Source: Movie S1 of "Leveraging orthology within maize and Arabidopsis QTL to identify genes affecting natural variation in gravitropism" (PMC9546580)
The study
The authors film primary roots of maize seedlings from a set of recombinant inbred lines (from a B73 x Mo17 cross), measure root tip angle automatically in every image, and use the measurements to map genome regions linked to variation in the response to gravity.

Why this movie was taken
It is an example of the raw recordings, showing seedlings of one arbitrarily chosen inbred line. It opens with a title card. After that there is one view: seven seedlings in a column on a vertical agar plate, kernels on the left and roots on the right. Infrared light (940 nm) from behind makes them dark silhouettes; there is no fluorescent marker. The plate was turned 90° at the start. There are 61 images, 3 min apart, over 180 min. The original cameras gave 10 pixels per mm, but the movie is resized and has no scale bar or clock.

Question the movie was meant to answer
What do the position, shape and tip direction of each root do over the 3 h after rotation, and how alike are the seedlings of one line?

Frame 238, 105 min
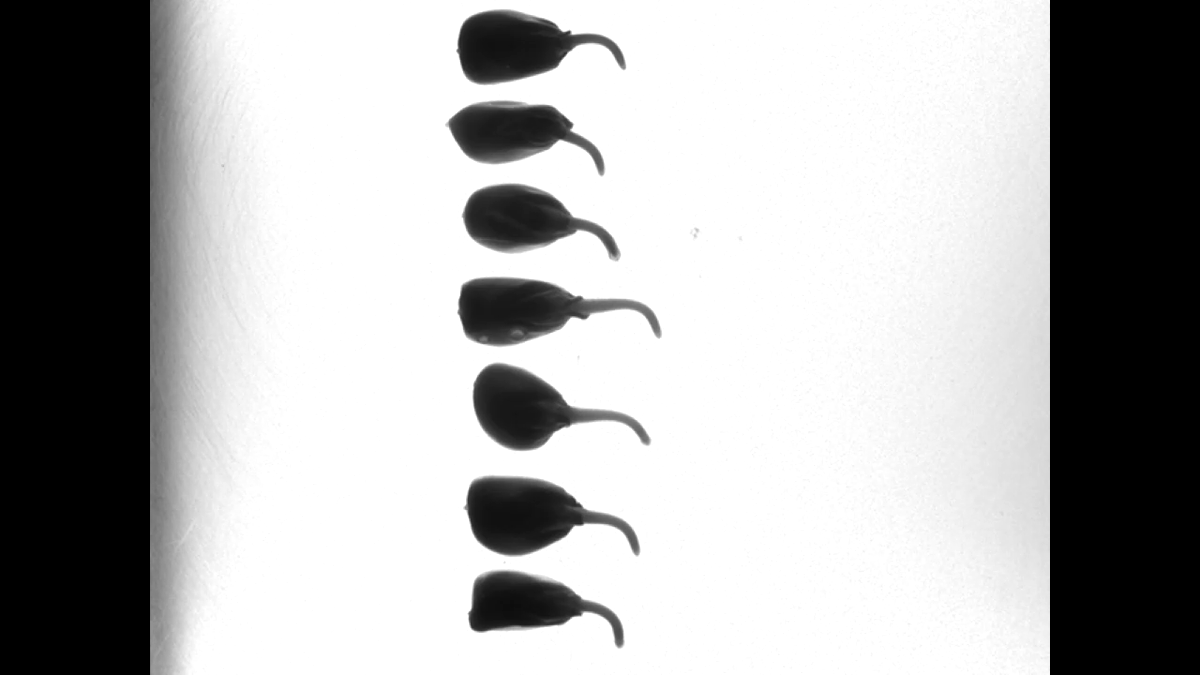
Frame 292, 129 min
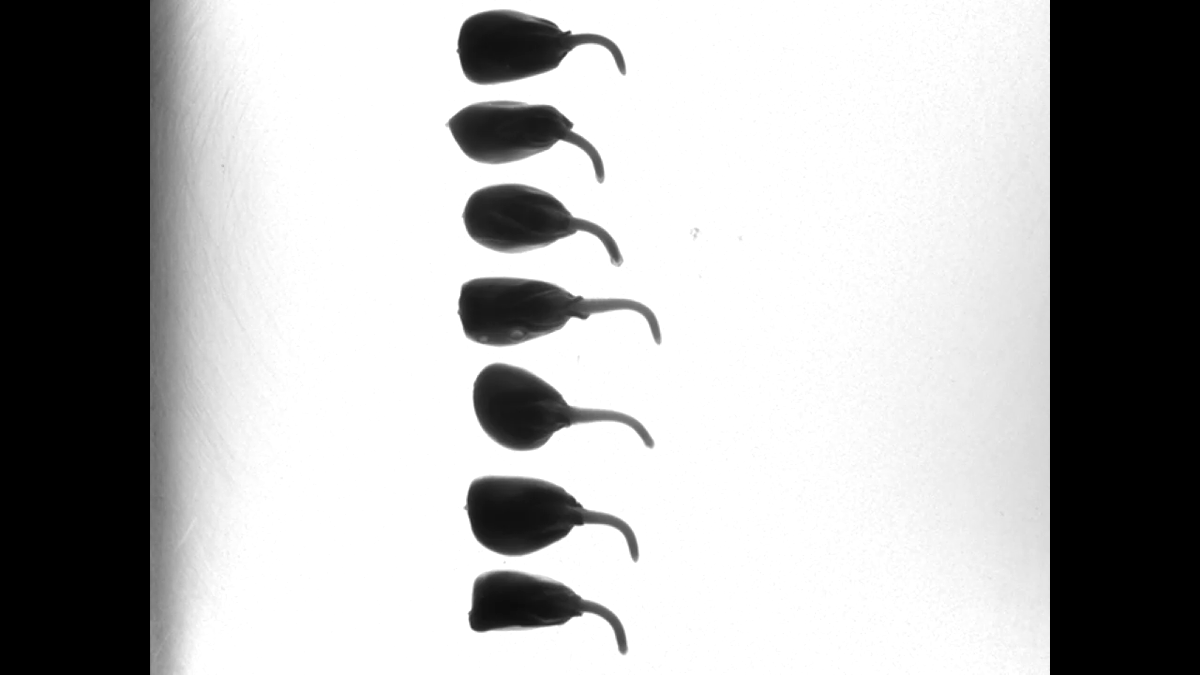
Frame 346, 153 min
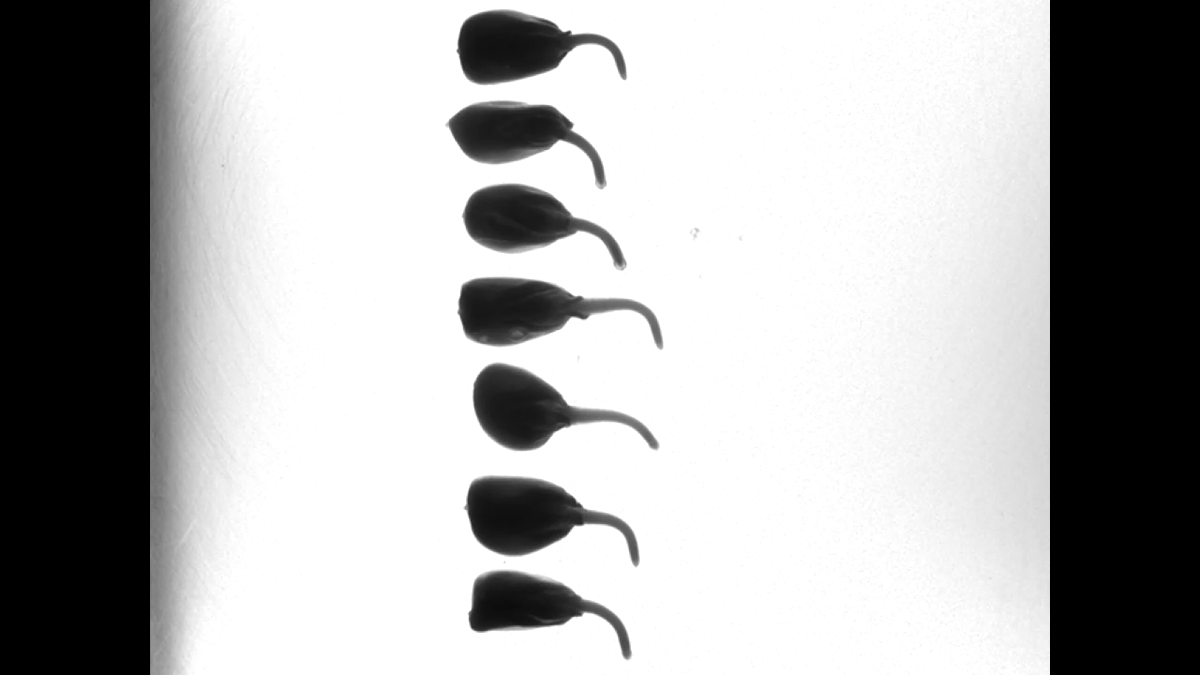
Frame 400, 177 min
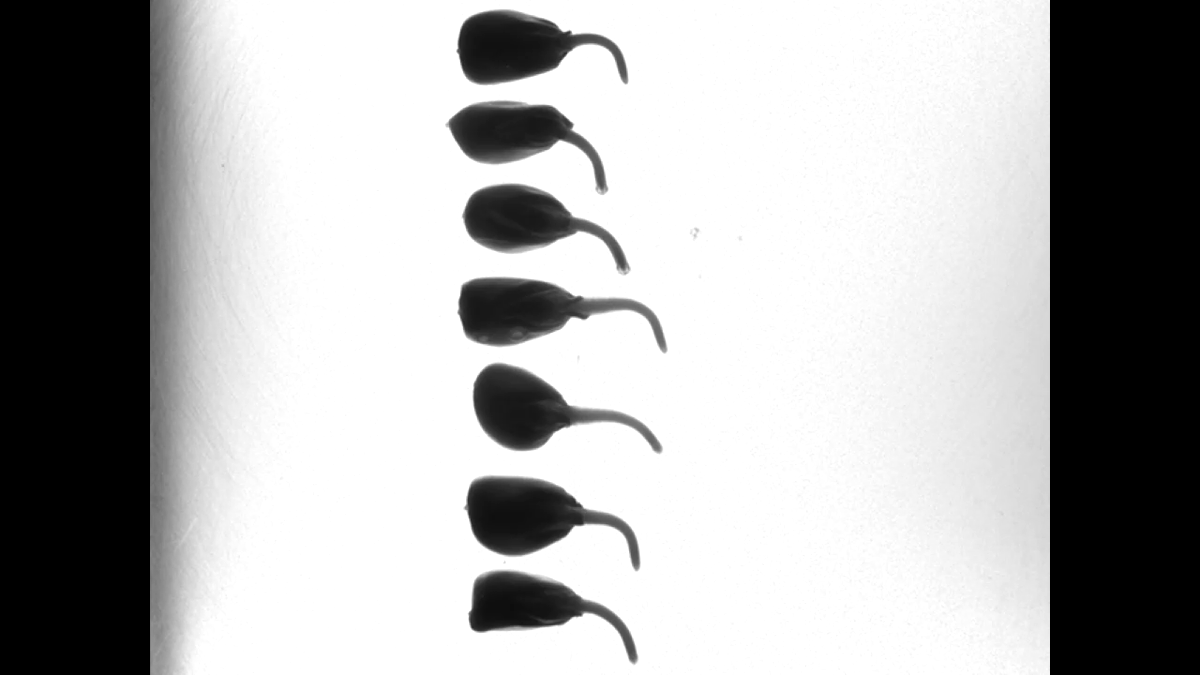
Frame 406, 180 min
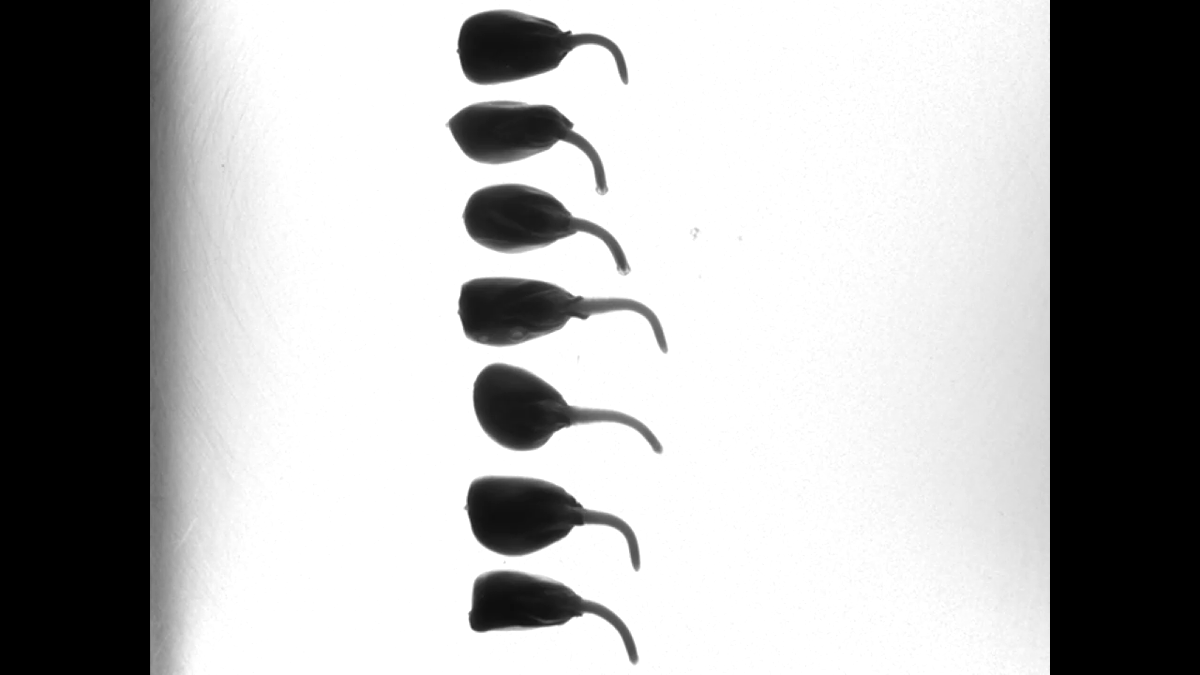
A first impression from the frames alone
The fastest-turning root nearly reaches vertical, then gives back about 10° while gravity still acts. Frames: about 96 min after the first image the apex is within about 5° of vertical, the steepest of the seven. It then eases to the mid-70s below horizontal by 180 min. Over this span the tip moves outward almost as much as it descends and the arch loosens, although the apex still points steeply down. Equal flank growth would only have held the heading. Inference: the lower flank now outgrows the upper, so the bend is actively opening. Established knowledge: maize roots straighten after bending when put on a clinostat (PMC7010715), but here gravity is not withdrawn. Partial reversal before any overshoot past vertical suggests straightening can outweigh a weak residual gravity signal. Nutation, agar deflection or return to a set angle near 80° are alternatives.

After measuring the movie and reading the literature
Fastest-turning maize root eases back after peak
One of seven maize roots laid on their sides, the fastest-bending one, came within about 5° of straight down and then swung back about 10° while it kept growing, a peak-and-return that the authors already measure and map as "overshoot".

The cause of this reversal cannot be tested in the movie: no marks on the flanks, no clinorotation, and only three hours. What can be tested is whether it happens, and it does, strongly in one root of seven.

A maize root laid on its side bends down because its upper flank outgrows the lower. The lowest seedling bends fastest. Its apex peaks at 85-86° below horizontal about 96 min after the first image and averages 75.6° in the last quarter hour, a drop of 8.4-10.4° across two thresholds and two measures, with frame noise below 1°. Known rotations are recovered within 0.6°. Slightly behind the apex the drop is smaller, 5.0-6.7°, so the 10° belongs to the apex.

The kernel turns less than 0.1° after the peak, and the root next to it hardly changes heading, while the tip-ward part opens and keeps lengthening. Other roots steepen meanwhile, so the plate did not tilt. If growth alone is responsible, the lower flank must have grown about 6% more than the upper. That is inferred; contact with the agar is not excluded.

Among siblings, seedlings 4 and 5 give back a few degrees, and four do not reverse once debris at two tips is avoided. One of those four, seedling 6, ends steeper than the reversing root. Drop does not correlate reliably with bending speed or peak height. This weighs against a simple rule that a strongly bent root must straighten. The first reader's mechanism therefore stays possible but unproven. A root returning to its own resting angle fits too: siblings end between 57 and 82°, and Methods say starting directions were not always vertical. The two-step return leaves an oscillation open.

The phenomenon is in the source paper. The authors define overshoot as peak minus final angle, map it, and suggest that a late locus may swing the tip back. Figure 1 plots line averages that peak and fall below vertical, and Figure 5D shows maize controls dipping from about 31°. Figures 3 and 4 show Arabidopsis only. Elsewhere, maize roots straighten on a clinostat, while under steady gravity control averages hold near 80°; an Arabidopsis model combines gravity and curvature sensing.

What remains is one well-measured example of a known trait. Marked flanks, 6-8 h of filming and clinorotation at the peak would be needed to find its cause.

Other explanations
1. Autotropic straightening outweighing a weak gravity signal (first reader's reading): fits an opening bend; against: 4 of 7 bent roots do not reopen, steep seedling 6 among them, and it is not separable from a resting angle here. About 35% as the main driver.
2. Return to a non-vertical resting angle: siblings end at about 57-82°; Methods say original root direction was not always vertical; against: seedling 7's own resting angle is unknown. About 30%.
3. Nutation or damped oscillation: two-step return, and a maize group mean in Fig. 5D dips and rises; against: no full cycle in 3 h. About 15%.
4. Agar friction, surface-film or out-of-plane deflection: no obstacle seen, lengthening continues; contact forces not measured. About 15%.
5. Rigid sliding, kernel rotation or encoding artefact: excluded. Under 2%.

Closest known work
PMC9546580 (source, opened): same assay; the same peak and return below vertical is plotted and mapped as line averages. Left over: the size and position of the return in one unaveraged seedling, which is a detail rather than a new phenomenon.
PMC7010715 (opened): maize roots straighten on a clinostat; under steady gravity control means reach about 80° and hold; drug-treated roots pass vertical to about 110° and return. Differs: no return in control means.
PMC10773994 (opened): Arabidopsis model of gravity plus curvature sensing, equivalent to a damped oscillator; concerns overshoot past vertical, not this case in maize.
PMC10352312, PMC13577761 (not opened; search abstracts only): shoot straightening limiting bending; wheat and rice roots returning to set angles.

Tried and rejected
Kernel drift and rotation (control): excluded. Speed or peak height predicting the return: not supported over seven roots; dropping seedlings 2 and 3 raises the speed correlation to 0.7-0.9 (p 0.04-0.19), but with n = 5 and after choosing roots this is not evidence. Apex drops of 9.7° (seedling 2) and 18.7° (seedling 3) at threshold 200 were produced by a translucent blob at the tip: clear of it the drops are 0-0.6°. Whole-plate tilt: seedlings 1 and 6 rise over the same span. Line-wide effect: the mean of seven falls only from 71.9 to 70.8°. Spliced or repeated frames: only image holds and small differences that look like compression keyframes.

